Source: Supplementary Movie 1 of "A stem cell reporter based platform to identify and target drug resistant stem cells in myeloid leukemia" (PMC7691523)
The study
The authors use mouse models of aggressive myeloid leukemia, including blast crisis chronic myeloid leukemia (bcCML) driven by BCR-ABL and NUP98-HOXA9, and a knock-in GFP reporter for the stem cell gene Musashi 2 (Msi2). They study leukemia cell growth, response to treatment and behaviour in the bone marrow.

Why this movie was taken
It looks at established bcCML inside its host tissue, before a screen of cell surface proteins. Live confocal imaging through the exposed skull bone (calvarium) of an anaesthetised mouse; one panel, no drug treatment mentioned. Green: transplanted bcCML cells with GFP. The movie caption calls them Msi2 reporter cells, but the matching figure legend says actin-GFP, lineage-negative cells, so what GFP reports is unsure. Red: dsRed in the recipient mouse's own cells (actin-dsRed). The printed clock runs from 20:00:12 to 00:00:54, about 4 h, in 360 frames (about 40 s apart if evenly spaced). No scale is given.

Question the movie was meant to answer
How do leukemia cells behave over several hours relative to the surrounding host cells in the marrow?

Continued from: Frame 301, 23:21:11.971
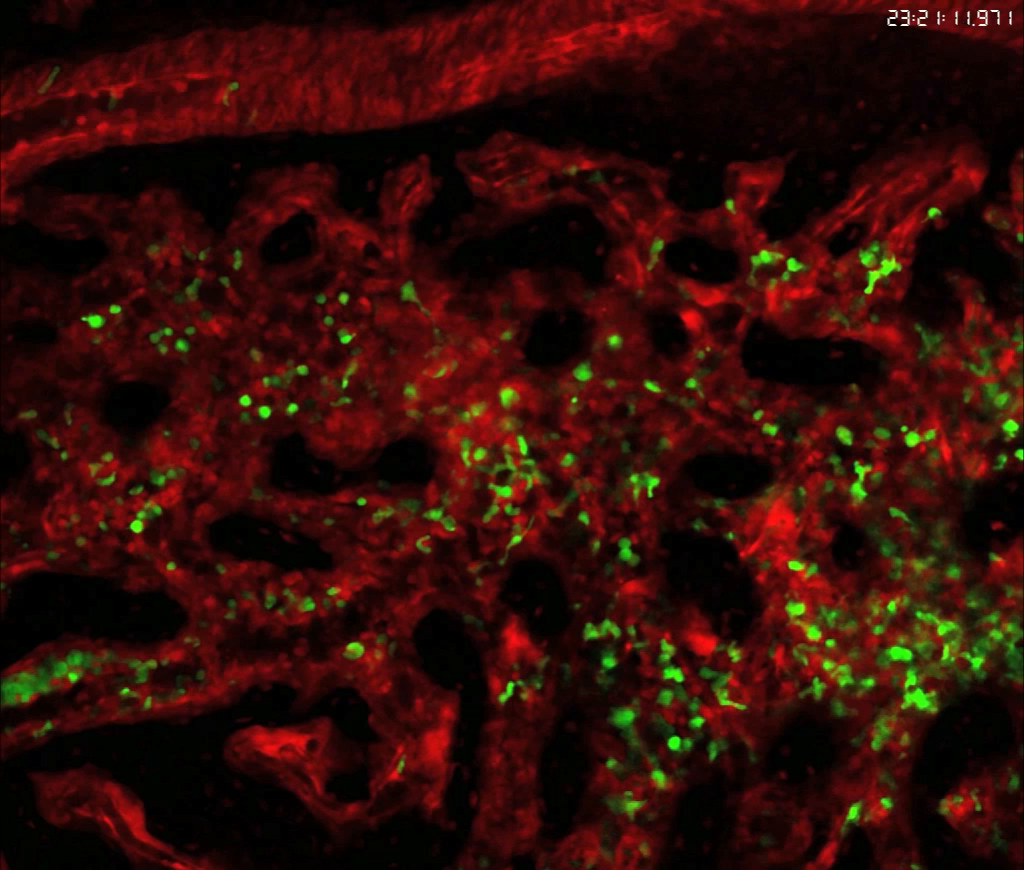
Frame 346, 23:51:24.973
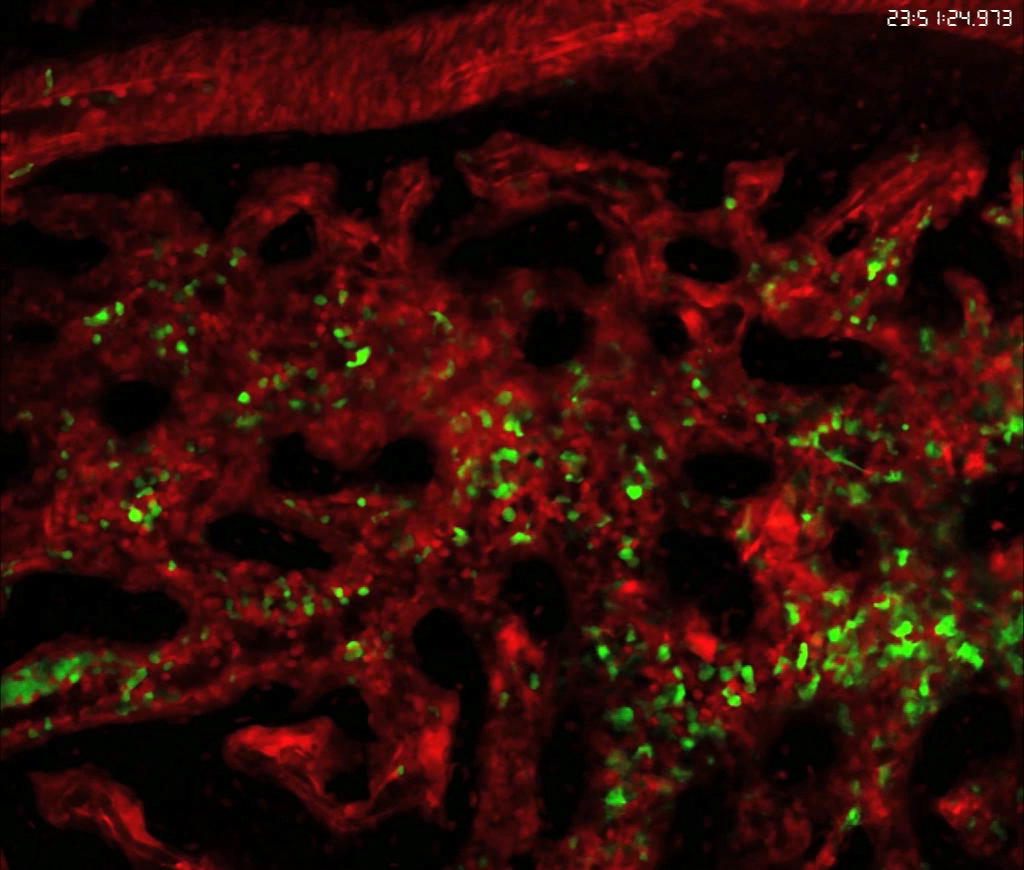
The blasts are extending unusually long, thin processes while others nearby hold firm, so anchoring and probing continue side by side. In the marrow above the dense patch, compact blasts give way after mid-interval to stretched bodies, then a long form, and finally a branched group with a fine, straight process reaching toward the marrow's far side. This fits an actin-driven protrusion or a trailing tail left by a slow rear; without a traced direction of travel I cannot choose, and touching blasts may contribute.

By contrast, a blast left of the oval bone island settles from a lobed form into a rounded body within ten minutes, then stays for about twenty, probably held by adhesion or packing. In the left-central marrow, a bright blast lengthens upright, then ends hooked and slightly farther along. The group near the upper marrow edge loops, branches and finally separates into small bodies, without evident division.

Beside the striated vessel, the cell that seemed to have left first draws back until one end touches the wall again, then returns to the tissue's outer margin and stays there, so crossing need not lead directly away. The crawling cell at the slit's far end shrinks and fades in place by about 23:33, probably out of the plane. The vessel-side strip holds.

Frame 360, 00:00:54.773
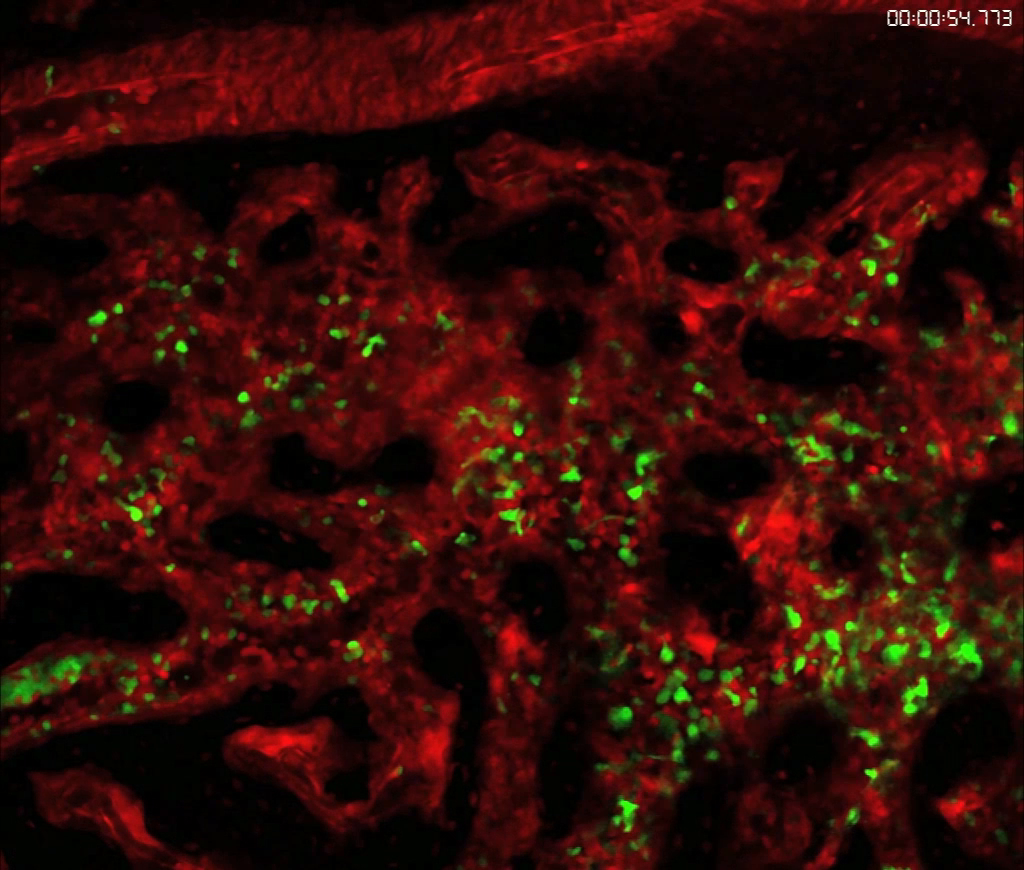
The blasts finish as they have behaved throughout: crawling and reshaping locally among surviving host cells. Above the dense patch, the fine process persists for about six minutes while its tip, ending in a small knob, draws back toward the cell body, then disappears, leaving a compact, branched group. Because the group barely moved, a retracted actin-driven protrusion now seems likelier than a trailing tail, although depth loss may contribute.

At the patch's lower edge, one blast briefly curls around a dsRed-bright centre and then opens, which fits probing around a host cell better than lasting engulfment. Late on, hooked blasts become clear in the strip between the lower bones. The rounded blast left of the oval bone still holds while neighbours gather above it.

The upright cell in the striated tissue just outside the vessel stays put, while inside the slit one GFP cell holds to the lower wall and a round one shows briefly, so attached, passing and apparently emigrated cells coexist. The vessel-side strip holds. Over four hours the leukemia is mobile yet largely retained, with no convincing division; which adhesions retain it, this movie cannot show.

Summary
Established bcCML shares this skull marrow with surviving host tissue. BCR-ABL and NUP98-HOXA9 are known to sustain growth and immaturity. The GFP blasts seen here are retained locally yet keep moving, probably through a balance of adhesion, packing and actin-driven crawling. At 20:00 they were unevenly spread among dsRed host cells. By 20:28 blasts in the dense patch were changing neighbours, and from 20:48 many became angular, hooked or branched. Shape changes reversed within minutes (20:57–21:03), usually with little net travel. At 21:33 a focal jump brought many blasts into view within 41 seconds, so some apparent gathering and loss was depth change. From about 21:26 GFP cells appeared in a slit within the striated host band, probably a vessel. One held to its wall from 22:31 to 22:54, others crawled there, and around 22:59–23:01 one appeared to cross the wall into the surrounding tissue. At 23:51 a branched group carried a long, fine process, retracted by 00:00. Bone islands and a packed vessel-side strip stayed put, and I saw no convincing division.

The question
The movie answers this partly. Within the marrow, leukemia cells crawl and reshape between host cells over minutes but mostly remain in the same neighbourhood, while bone and broad host architecture stay steady. Among blasts that could be followed, the typical shift over ten minutes was about a third of a rounded blast's diameter, and a few stayed within about a cell width from 21:33 to 00:00. In another mouse AML model, calvarial imaging likewise found motile blasts with random-like, diffusive to subdiffusive paths (PMC6446728). The clearest frames run from 20:28 to 21:03, when blasts stretch, compact and regroup around fixed bone, and from 22:36 to 23:01, when one extends along host tissue and others adhere, crawl and apparently cross at the vessel. Contact with particular host cells is not proven: no host cell type is marked, and one plane cannot separate touching from overlap in depth. Focal shifts also prevent reliable counting, and without healthy donor cells I cannot call this behaviour leukemia-specific.

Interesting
A leukemia cell seems to leave the vessel: it spans the wall, narrows there and lies outside within about three minutes (22:58–23:01), later returning to the wall line and going out again. I am confident that cells adhere and crawl, and fairly confident of the crossing, though a curved wall could mimic it and the band may be suture or vessel wall. A vascular dye, image stacks through depth and integrin-blocking antibodies would test this.

The vessel-side strip holds while the dense patch rearranges, which could mean an adhesive niche or simple crowding. Its persistence is clear, but individual cells there are poorly resolved, so hidden exchange is possible. Photoconverting a few cells, with stromal markers and adhesion blockade, would distinguish these.

Many blasts extend and retract with little net travel, perhaps sampling host surfaces or being tethered while trying to move. I am confident they change shape but unsure why. Three-dimensional tracking with an F-actin reporter and host-cell markers, compared with transplanted normal progenitors, would show whether probing follows particular contacts.

